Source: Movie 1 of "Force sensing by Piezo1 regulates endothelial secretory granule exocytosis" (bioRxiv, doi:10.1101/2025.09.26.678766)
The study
The authors use cultured human endothelial cells and mouse microvessels to ask whether the force-gated cation channel Piezo1 influences the release of Weibel-Palade bodies, the storage organelles that hold von Willebrand factor.

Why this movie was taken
It is part of the cell culture tests of Yoda1, a drug that opens Piezo1 without membrane tension. Human umbilical vein endothelial cells (HUVEC) were loaded with the calcium dye Fluo-4 AM (brighter when calcium rises), washed, and imaged live by confocal microscopy in a calcium-containing salt solution. Yoda1 (5 µM) was added after the first Z stack, at about 5 s. There is a single panel, shown in false colour that appears to run from dark blue (low signal) through purple and orange to yellow-white (high). Z stacks (0.5 µm interval) were taken continuously for about 5 min; the printed clock runs from 0 to 296 s over 39 frames, about 8 s apart on average. Scale bar 10 µm.

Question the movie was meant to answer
Does the calcium signal in the cells change after Yoda1 is added, and if so, when, where and for how long?

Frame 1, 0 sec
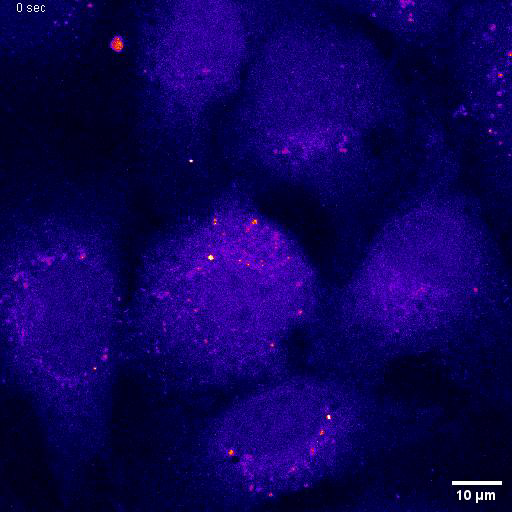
These human umbilical vein endothelial cells are at rest, holding cytosolic calcium low before Yoda1 arrives. In endothelium generally, plasma-membrane and ER pumps keep free calcium near 100 nM against millimolar levels outside and a filled ER store, so opening even a few channels can raise it quickly. Piezo1 is a trimeric cation channel that normally opens when flow or stretch tenses the membrane. Yoda1 favours its open state without that force, so the experiment asks whether the channel alone can admit calcium. The consequence of interest is secretion, because a calcium rise is a known trigger for Weibel-Palade bodies to fuse and release von Willebrand factor; the granules themselves are not labelled here.

Fluo-4 is dim and diffuse through the cell bodies, including the smooth oval regions that are probably nuclei, with no wave or locally elevated patch of cytosol. The central cell is somewhat brighter than its neighbours, but with a single-wavelength dye this could reflect loading or thickness as much as calcium. The bright puncta, clustered around the likely nuclei in several cells, are probably dye trapped in endosomes, lysosomes or other organelles; one frame cannot exclude brief local calcium release. This is the pre-drug baseline for each cell.

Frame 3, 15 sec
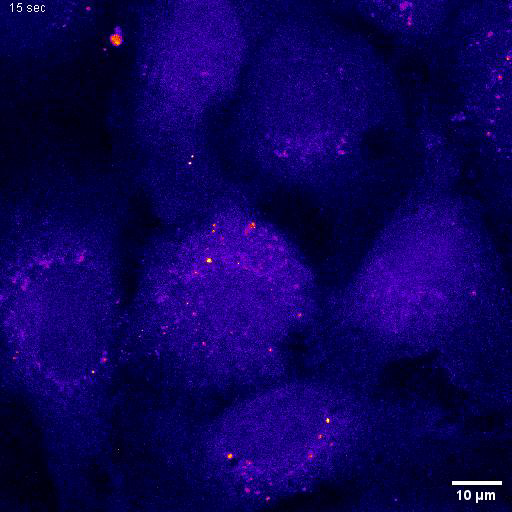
About 10 s after Yoda1, these endothelial cells still lack a strong, shared calcium rise, although a few may be starting one. Fluo-4 is slightly brighter in the cell above and to the left of the central cell, including its thin cytoplasm reaching toward that cell, and in the cell to the right. The central cell and most others stay near baseline, and at 7 s no cell had risen. A small shift in focus when the drug was added could also bring thin cytoplasm into view, so this onset is provisional.

The lag is plausible: Yoda1 must mix through the bath and reach Piezo1 in the membrane, and early calcium entry can be absorbed by cytosolic buffers and removed by pumps. Uneven drug arrival or differing Piezo1 levels could explain unequal starts. The puncta persist without a matching cytosolic rise around them, which fits trapped dye better than local calcium release.

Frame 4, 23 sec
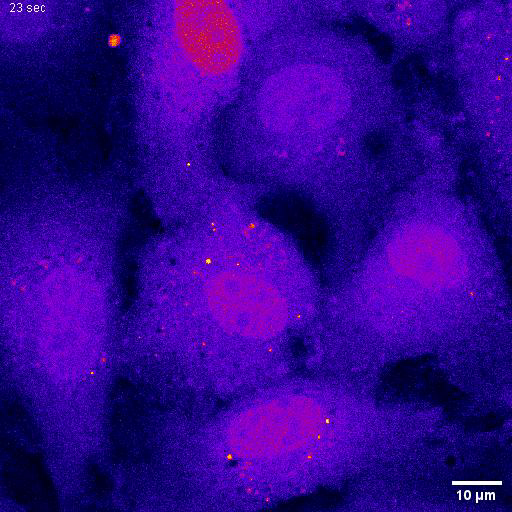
Between 15 and 23 s, about 18 s after Yoda1, calcium rises in nearly every endothelial cell in view. Fluo-4 brightens through the cell bodies and thin cytoplasm, while the gaps between cells stay dark, so a focus shift alone is unlikely. The cell above and to the left of the central cell responds most strongly; it was one of the two early candidates, which supports that provisional onset.

The smooth ovals now stand out as nuclei, several with darker nucleoli. Calcium probably reaches them from the cytosol through nuclear pores. Their greater brightness need not mean higher calcium, because Fluo-4 often fluoresces more in nuclei and organelles there do not exclude dye.

The near-synchronous rise, with no wavefront resolved at this 8 s spacing, fits drug reaching Piezo1 on all cells. Entry through Piezo1 is the likely trigger, but store release could be amplifying it. Bright puncta change little, consistent with trapped dye.

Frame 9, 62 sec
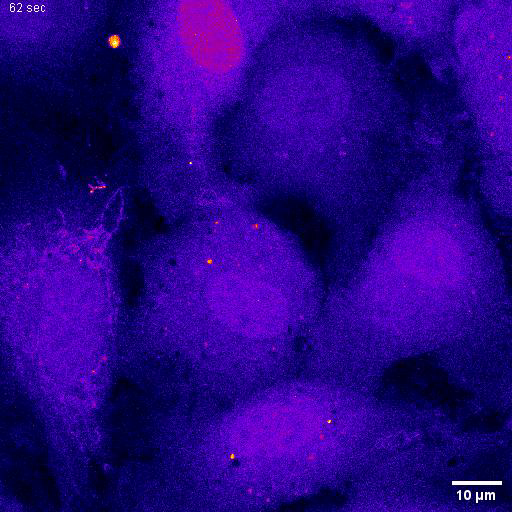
Calcium in most of these endothelial cells peaks by about 31 s and then falls, so removal probably outpaces supply. Fluo-4 in most nuclei loses about half of its rise by 62 s; the strongest responder fades too but remains brightest. Yoda1 has not been washed out, so plasma-membrane and ER pumps are probably clearing calcium while a store-release component ends or Piezo1 entry lessens. The cell at the right edge peaks later, at about 39 to 46 s, and has barely begun to fall, so recovery is uneven.

The left cell develops fine bright strands and a loop along its upper margin, appearing faintly from about 46 s and spreading above and around the nucleus by 62 s. Their branching, threadlike layout suggests mitochondria in thin cytoplasm. They gain signal while the nucleus beside them dims, so a fading background alone does not explain them; matrix calcium uptake is one possibility. Nuclear borders and many puncta soften over the same interval, and similar lace appears faintly near other cells, so a focus change may contribute and exaggerate the fall. None of this shows granule release.

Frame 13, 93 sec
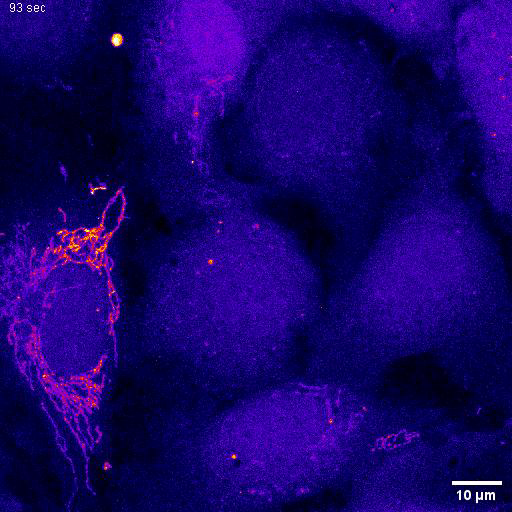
Cytosolic calcium keeps falling in these endothelial cells with Yoda1 still present, while calcium appears to build up in mitochondria, most strikingly in the left cell. Its Fluo-4 network more than doubles in brightness above the nucleus from 62 to 93 s, as branching threads that surround the dimming nucleus and run into its tapered lower end. The central cell's nucleus is already back near its starting signal by 93 s.

Fluo-4 AM can enter organelles, and in other cells the mitochondrial uniporter takes in calcium during a cytosolic rise and slower exchangers release it, so the matrix can lag and outlast the cytosol. Threads in fixed positions brightening while the cytosol dims fit that. Focus drift or a matrix pH change could contribute, and no mitochondrial marker confirms it.

Similar threads appear more weakly in the strongest responder, whose nucleus has faded markedly, and in the lower cell, but hardly in the central cell. There they stand out mainly because the cytosol fades, since the threads do not themselves gain signal after about 70 s. Dye loading or uptake may differ between cells.

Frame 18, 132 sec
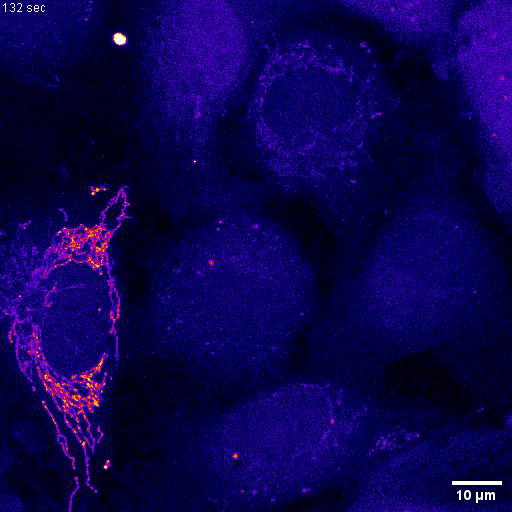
Fluo-4 in the cytosol of these endothelial cells returns to its starting level and then sinks below it, with Yoda1 still in the bath. The central, right, left and lower cells pass their starting brightness between about 93 and 117 s, and the strongest responder nears its own by 132 s. The early peak is therefore not sustained as a dye signal, but bleaching or dye loss must share in a fall below rest, so a smaller persistent Piezo1 entry could be hidden. The right-edge cell is still well above its start.

The probable mitochondria follow different timetables. In the left cell, the upper network and loop peak at about 109 s and lose nearly a third of their signal by 132 s, while the lower network and tail threads keep gaining until about 124 to 132 s. Uptake giving way to release at different times along the cell would fit; so would a slight tilt of the imaged plane. In the cell above and to the right of the central cell, a granular perinuclear ring emerges from about 109 s, but its own brightness hardly rises. It is mostly exposed as the nucleus and cytosol dim, so late calcium loading is not needed to explain it. Threads in the strongest responder and lower cell fade.

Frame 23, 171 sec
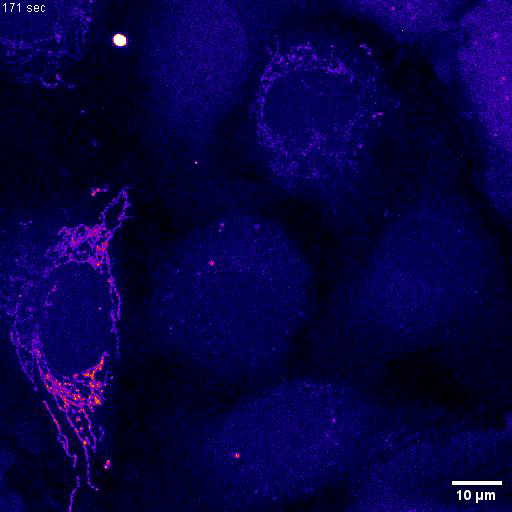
The left cell's probable mitochondria now appear to be unloading in Yoda1, while cytosolic Fluo-4 in most of these endothelial cells drops well below its pre-drug level. The central and right cells hold less than half of their starting signal at 171 s. Because resting calcium is already low, bleaching or dye loss probably accounts for much of this late decline, and it should not be read simply as continued clearance. The strongest responder has also fallen below its own start, while the right-edge cell remains brightest and above its start.

The left cell's Fluo-4 network dims from 132 to 171 s, most strongly above the nucleus, where about half of the signal goes, while the lower network loses about a third. In other cells, mitochondrial exchangers return matrix calcium to the cytosol once uptake slows; such release would fit, though bleaching could add to the fade. The threads and loop keep their layout, which argues against fragmentation.

The cell above and to the right of the central cell keeps its perinuclear ring at nearly constant brightness. Threads in the upper-left corner cell instead gain signal from about 148 s while the cytosol around them dims. This could be delayed mitochondrial loading, but slight focus drift or tilt is at least as likely.

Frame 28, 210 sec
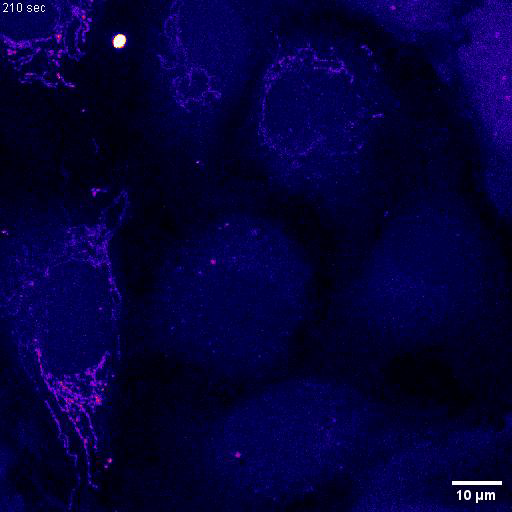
These endothelial cells show no second cytosolic calcium rise more than three minutes into Yoda1. Diffuse Fluo-4 keeps sinking in the central, right and lower cells, to about a third to a half of its pre-drug level by 210 s, so the dye no longer gives a fair measure of their resting calcium. A balance between Piezo1 entry and clearance cannot be judged from it. The right-edge cell is still above its start.

The probable mitochondria diverge further. The left cell's network keeps dimming, the upper part and loop nearly fading out while the lower threads persist, which still fits slow matrix calcium release. Meanwhile, threads nearly double in brightness in the upper-left corner cell, and from about 187 to 195 s others emerge beside and below the nucleus of the strongest responder, partly above where its earlier threads lay. The ring above and to the right of the central cell weakens, most visibly in its lower, granular part.

The threads that brighten do so while the cytosol around them dims, so they are not merely unmasked. New mitochondrial uptake without a visible cytosolic rise is possible but hard to explain this late. A slow focus drift or tilt, bringing some organelles into the imaged plane and losing others, is probably the better reading, so unloading in the left cell is less secure.

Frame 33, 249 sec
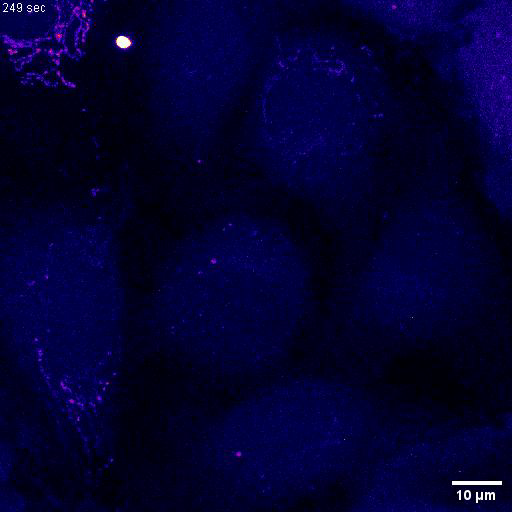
The probable mitochondria of these endothelial cells lose signal in two distinct ways, with no second cytosolic rise in Yoda1. In the strongest responder, the threads beside and below the nucleus keep brightening to their clearest at 218 s, and by 226 s about three quarters of their contrast is gone, leaving faint diffuse Fluo-4. Threads in neighbouring cells change little in that step and the cells do not shift sideways, so a slow drift of the whole field explains the loss poorly. A sudden release of matrix calcium is possible. So is a permeability transition, which in other cells passes molecules as small as Fluo-4 and can be provoked by laser light as well as calcium. No rise in diffuse signal accompanies the loss, and a local movement out of focus is not excluded.

The left cell instead fades gradually: its upper network and loop become faint first, then its lower threads thin to scattered beads by 249 s. Slow calcium efflux, dye loss or defocus would all fit, and the beads may be surviving bright spots rather than fragments. The ring above and to the right of the central cell also fades, while the upper-left corner cell's network stays bright, so the loss is not shared by all cells.

Diffuse cytosolic Fluo-4 stays below its pre-drug level in most cells, which rules out another large rise but not a small sustained one.

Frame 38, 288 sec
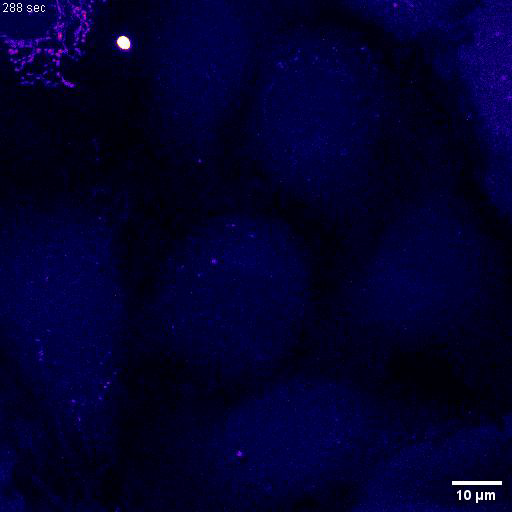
These endothelial cells end close to five minutes in Yoda1 with low Fluo-4 and no second rise; the right-edge cell, slow to recover, now falls back to about its starting brightness. The visible response is therefore one early transient. Most other cells are far below their pre-drug signal, which calcium clearance alone cannot explain, so bleaching or dye loss could hide a sustained Piezo1 entry. In another HUVEC study, 5 µM Yoda1 kept calcium raised at 8 min (PMC7948745).

The left cell's probable mitochondria lose nearly all their remaining Fluo-4 signal. Tail threads are essentially gone by about 257 to 265 s, and the arc below the nucleus thins to a few beads. These beads stay where brighter spots already sat, which favours surviving bright spots over moving fragments. The upper-left corner cell's network loses only about a tenth of its signal over the same 39 s, so uniform defocus or bleaching of the whole field explains the left cell's loss poorly. Matrix calcium efflux, dye leak or local tilt remain possible.

The upper-left network keeps the patchy texture it had at 249 s, with no visible breakup. The ring above and to the right of the central cell shrinks to scattered dots.

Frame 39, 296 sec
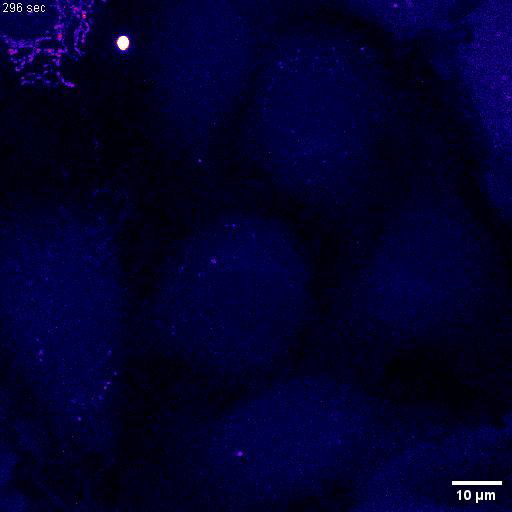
These endothelial cells do not visibly change calcium over the last 8 s: Fluo-4 stays low and diffuse in the cytosol, the right-edge cell remains the brightest cytosol at about its starting level, and the left cell keeps its few beads. The upper-left corner cell's probable mitochondria keep their layout.

Across the movie, Yoda1 is followed by one shared calcium rise, clear by 23 s, highest near 31 s in most cells and half gone about 30 s later, with slower recovery in cells toward the corners and right edge of the field. That shape fits Piezo1 opening, perhaps amplified by store release, then clearance as entry weakens; probable mitochondrial signal outlasts it in some cells. The main cells end at roughly a fifth to two fifths of their pre-drug signal, so dye loss or bleaching has distorted the tail of the response, and its true duration stays open. Without a vehicle, Piezo1-depleted or calcium-free comparison here, the movie cannot prove the channel or the calcium source. The transient could trigger Weibel-Palade body release, but no granule marker shows whether it did.

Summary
Piezo1 normally admits calcium when membrane tension opens it; Yoda1 favours opening without tension. These endothelial cells begin with low, diffuse Fluo-4 signal. After Yoda1 at about 5 s, a few probably start rising by 15 s, and nearly all do by 23 s. Most peak near 31 s, in cytosol and nucleus, and lose about half of the rise by 62 s, presumably as pumps outpace entry and any store release. No second shared rise follows.

Thread-like organelles, probably mitochondria, follow a slower course. In the left cell they brighten from about 46 s, peak at 109 s above the nucleus and about 124 to 132 s below it, and are almost lost by 265 s; in the upper-left corner cell they appear from about 148 s and persist.

By 296 s the main cells hold only about a fifth to two fifths of their pre-drug signal, so bleaching, dye loss or defocus adds to calcium clearance. The right-edge cell recovers far more slowly and ends at about its starting level.

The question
Yes: Fluo-4 rises after Yoda1, first provisionally at 15 s, clearly at 23 s and highest near 31 s. The rise fills the cell bodies and nuclei of nearly every cell, strongest in the cell above and to the left of the central cell. Cytosolic signal is back to its starting level by about 93 to 117 s in most cells, 140 s in the strongest responder and 290 s in the right-edge cell.

The movie answers when and where clearly, but duration only partly, because signal falling below baseline could hide a sustained rise; another HUVEC study found calcium still raised 8 min into 5 µM Yoda1 (PMC7948745). It has no vehicle, Piezo1-depleted or calcium-free control, so it does not establish the channel or calcium source, and it does not show granule release.

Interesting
1. Probable mitochondria brighten as the cytosol dims, most strikingly in the left cell (62 to 109 s, roughly threefold above the nucleus). This could be calcium uptake that outlasts the cytosolic transient. Confidence is moderate for mitochondria, lower for calcium, since focus, pH or light stress could contribute. In the cell above and to the right of the central cell, the ring is mostly exposed by the fading cytosol. Test with a matrix-targeted calcium sensor, a mitochondrial marker and uniporter knockdown.

2. Threads in the strongest responder brighten until 218 s and largely vanish by 226 s, while neighbouring cells' threads change little. This could be a permeability transition or abrupt calcium release. Confidence is low, because local defocus remains possible and laser light can itself provoke the transition. Test with a membrane-potential dye, full Z stacks, lower light and cyclosporin A.

3. The right-edge cell takes about 156 s to lose half of its rise, against about 62 s in most neighbours. More Piezo1 or weaker pumping could prolong calcium, and perhaps secretion. However, cells toward the corners of the field also recover more slowly, so stronger bleaching near the centre is a serious alternative. Confidence is high for the difference in signal, low for the cause. Test with a ratiometric sensor and an even-illumination check, followed by Piezo1 and von Willebrand factor staining of the same cells.

